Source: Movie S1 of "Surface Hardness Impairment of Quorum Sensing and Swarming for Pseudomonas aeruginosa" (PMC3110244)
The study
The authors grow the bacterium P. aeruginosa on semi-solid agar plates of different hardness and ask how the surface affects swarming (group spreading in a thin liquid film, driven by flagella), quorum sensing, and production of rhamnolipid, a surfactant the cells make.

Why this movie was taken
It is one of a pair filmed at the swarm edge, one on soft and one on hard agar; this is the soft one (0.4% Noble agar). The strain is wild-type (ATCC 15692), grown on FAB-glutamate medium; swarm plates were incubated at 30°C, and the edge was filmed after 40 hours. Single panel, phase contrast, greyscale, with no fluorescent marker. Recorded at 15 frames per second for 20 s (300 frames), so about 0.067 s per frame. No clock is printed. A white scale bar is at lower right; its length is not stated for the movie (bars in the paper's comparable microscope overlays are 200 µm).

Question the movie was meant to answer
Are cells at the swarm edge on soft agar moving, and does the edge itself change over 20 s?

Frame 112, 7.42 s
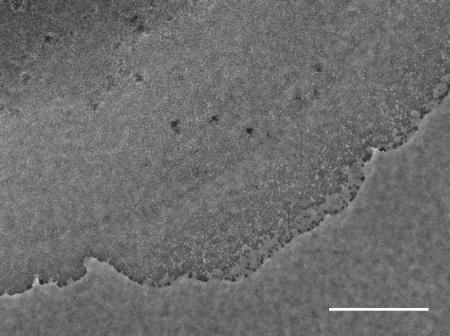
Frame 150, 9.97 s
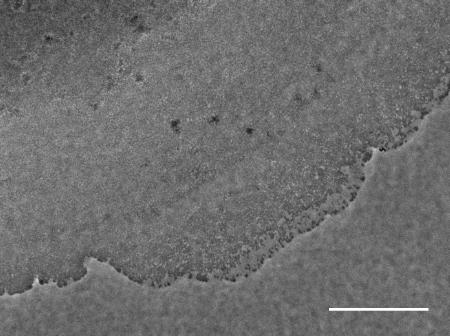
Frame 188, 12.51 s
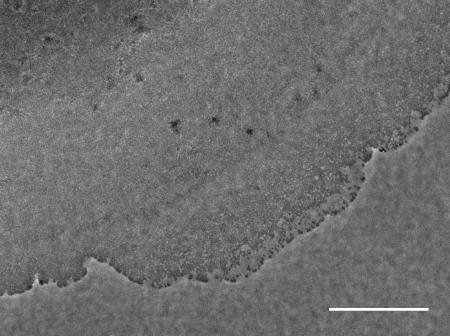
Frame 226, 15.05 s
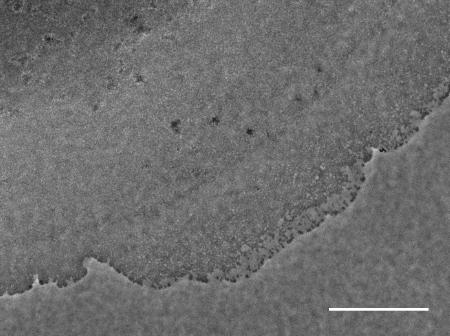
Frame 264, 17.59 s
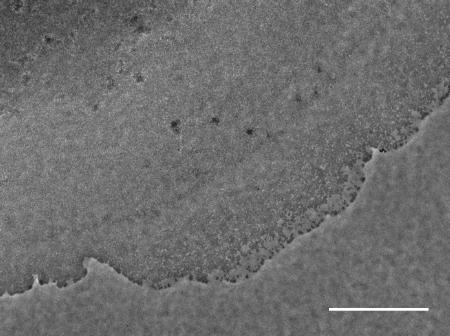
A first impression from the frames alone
Pale, cell-poor pockets open beside actively churning cells and persist. The frames show small rounded pale patches forming on the inner side of the sparser strip from about 6 s, clear by 10-12 s and still present at 20 s. The grain next to them turns over within about half a second, so swimmers should refill a passive gap almost at once. Something probably keeps cells out: local thinning of the film below a cell diameter, a patch of surfactant or matrix, or cells held by capillary forces at the pocket border. The background does not explain such gaps. They could be an early stage of dewetting or of a rim instability.

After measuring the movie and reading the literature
Pale gaps at swarm edge: mostly already there
Small pale, quiet spots really do sit beside moving bacteria at the edge of one soft-agar swarm and mostly last 20 seconds, but nearly all were there from the start, only one clearly widened, and such gaps are also plentiful in the one hard-agar movie.

At this soft-agar edge, cells are in two states: a narrow rim strip of nearly still dark cells with pale gaps, and a churning zone behind it. Motion beyond noise is 2-4 units within 15 pixels of the margin and 22-33 units 20-60 pixels back. The reader saw pale patches on the border between them and read these as pockets that open and then exclude swimmers.

The claim that they open comes out against the reader. Using six threshold settings with brightness and motion both corrected for drift, between 0 of 13 and 2 of 17 late gaps are new, and 0 or 1 of 8 to 11 early gaps are lost. Total gap area is flat or falls at four settings and rises 2-3% at two. Brightening and darkening balance: 171 against 188 pixels in the zone, 91 against 91 at its inner border. The claim that they persist holds over 20 seconds. Dewetting, which needs net growth, finds no support here.

One pocket does widen, at x245, y248. Its area goes from 28 to 52 pixels and its mean brightness from 117 to 133. It was already among the brightest 2% at the start and shows as a sliver in the first frames, before dark border cells shift aside. Its centre ends nearly still (0.8 units), but averaged over its whole area motion does not fall (9.5 to 13.4), and a second centre ranks only at the 24.5th percentile. Of four patches followed, one widened, one stayed still and pale, one faded, and one brightened but stayed active. A single pocket may be a lucky pick.

On hard agar, in the one other movie, the same detector finds 24-52 late gaps in a zone 3.6 times larger. Focus drift makes their changes there untrustworthy, and no movie lacks gaps by design. The source paper prints such gaps as stills, in Fig. 2, 3 and S4, and calls the hard-agar swarm an assemblage of aggregates; it gives no time series.

What keeps swimmers out was not tested. Shallow liquid is plausible because immobile, liquid-depleted cells near the edge are shown in B. subtilis (PMC11623706), but those spots move about, and film depth was not measured here. Stuck border cells, matrix, or cells out of focus remain open. The finding is a small instance of a known kind: still, gap-filled rim beside active swimmers. Interferometry and labelled cells filmed for minutes would be needed to go further.

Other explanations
1) Chance fluctuation and picking the most striking patch: brightness gains and losses balance (171 and 188 px) and P1's gain is only in the top 2.4% of zone pixels. Against: gaps themselves stay in place, unlike fluctuation of swimmers that decorrelate in about half a second. About 0.12 for the gaps, about 0.4 for P1's widening.
2) Early dewetting or rim instability: needs net growth; area was flat or fell at 4 of 6 settings and rose 2-3% at 2. About 0.03 over this 20 s; slower dewetting is not testable.
3) Surfactant or matrix patch: no stain or reporter in the movie. Fig. 2g shows almost no rhlA reporter on hard agar, where gaps also occur, which weakly argues against a surfactant patch; matrix untested. About 0.06.
4) Cells present but out of focus, or phase halo: single focal plane; cannot be excluded. About 0.07.
5) Drift or codec artefact: corrected and checked. Below 0.02.

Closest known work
PMC11623706 (opened, passages), nearest: B. subtilis near the colony edge; single cells become temporarily immobile where liquid is locally depleted, drier plates give more such cells, wet spots are not fixed in place; cites stalled E. coli at the edge. Same: still cells beside moving ones in a thin film. Differs: species; follows still cells, not empty gaps; shows liquid. Its spots are not fixed, whereas gaps here hold for 20 s (a shorter time than its 360 s). Left as new: only the empty-gap side of this, in one P. aeruginosa movie, with no cause shown.
PMC9200279 (opened, passages): B. subtilis stationary aggregates inside an active swarm. Same: static islands in motion; differs: cell-rich, matrix-linked.
PMC10540860 (opened, passages): P. aeruginosa swarm review; no small cell-free pockets in passages returned.
PMC7963483 (abstract opening only).
PMC3110244 (source, opened): still images of gaps.

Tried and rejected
Corrected in this version: the first draft said several early gaps refill and gave P1 the 9th percentile of activity. Those used brightness from registered but motion from unregistered frames. With both registered, 0-1 early gaps are lost per setting and P1 is at the 12.5th to 24.5th percentile.
Went against my reading: a wider band reaching image borders gave rising pale-quiet area (6742 to 8151 px) and 77 'born' against 60 'died' components; it includes the interior and the image border, so I rely on the named zone. The share of dark pixels 3-25 px from the margin rose from 0.378 to 0.410, which goes against net opening. Activity deeper in (30-120 px) fell somewhat, cause unknown, not claimed.
Absolute sizes not given: the bar is 100 px but its length is unstated; camera arithmetic fits 200 um at 10x or 50 um at 40x (inference).

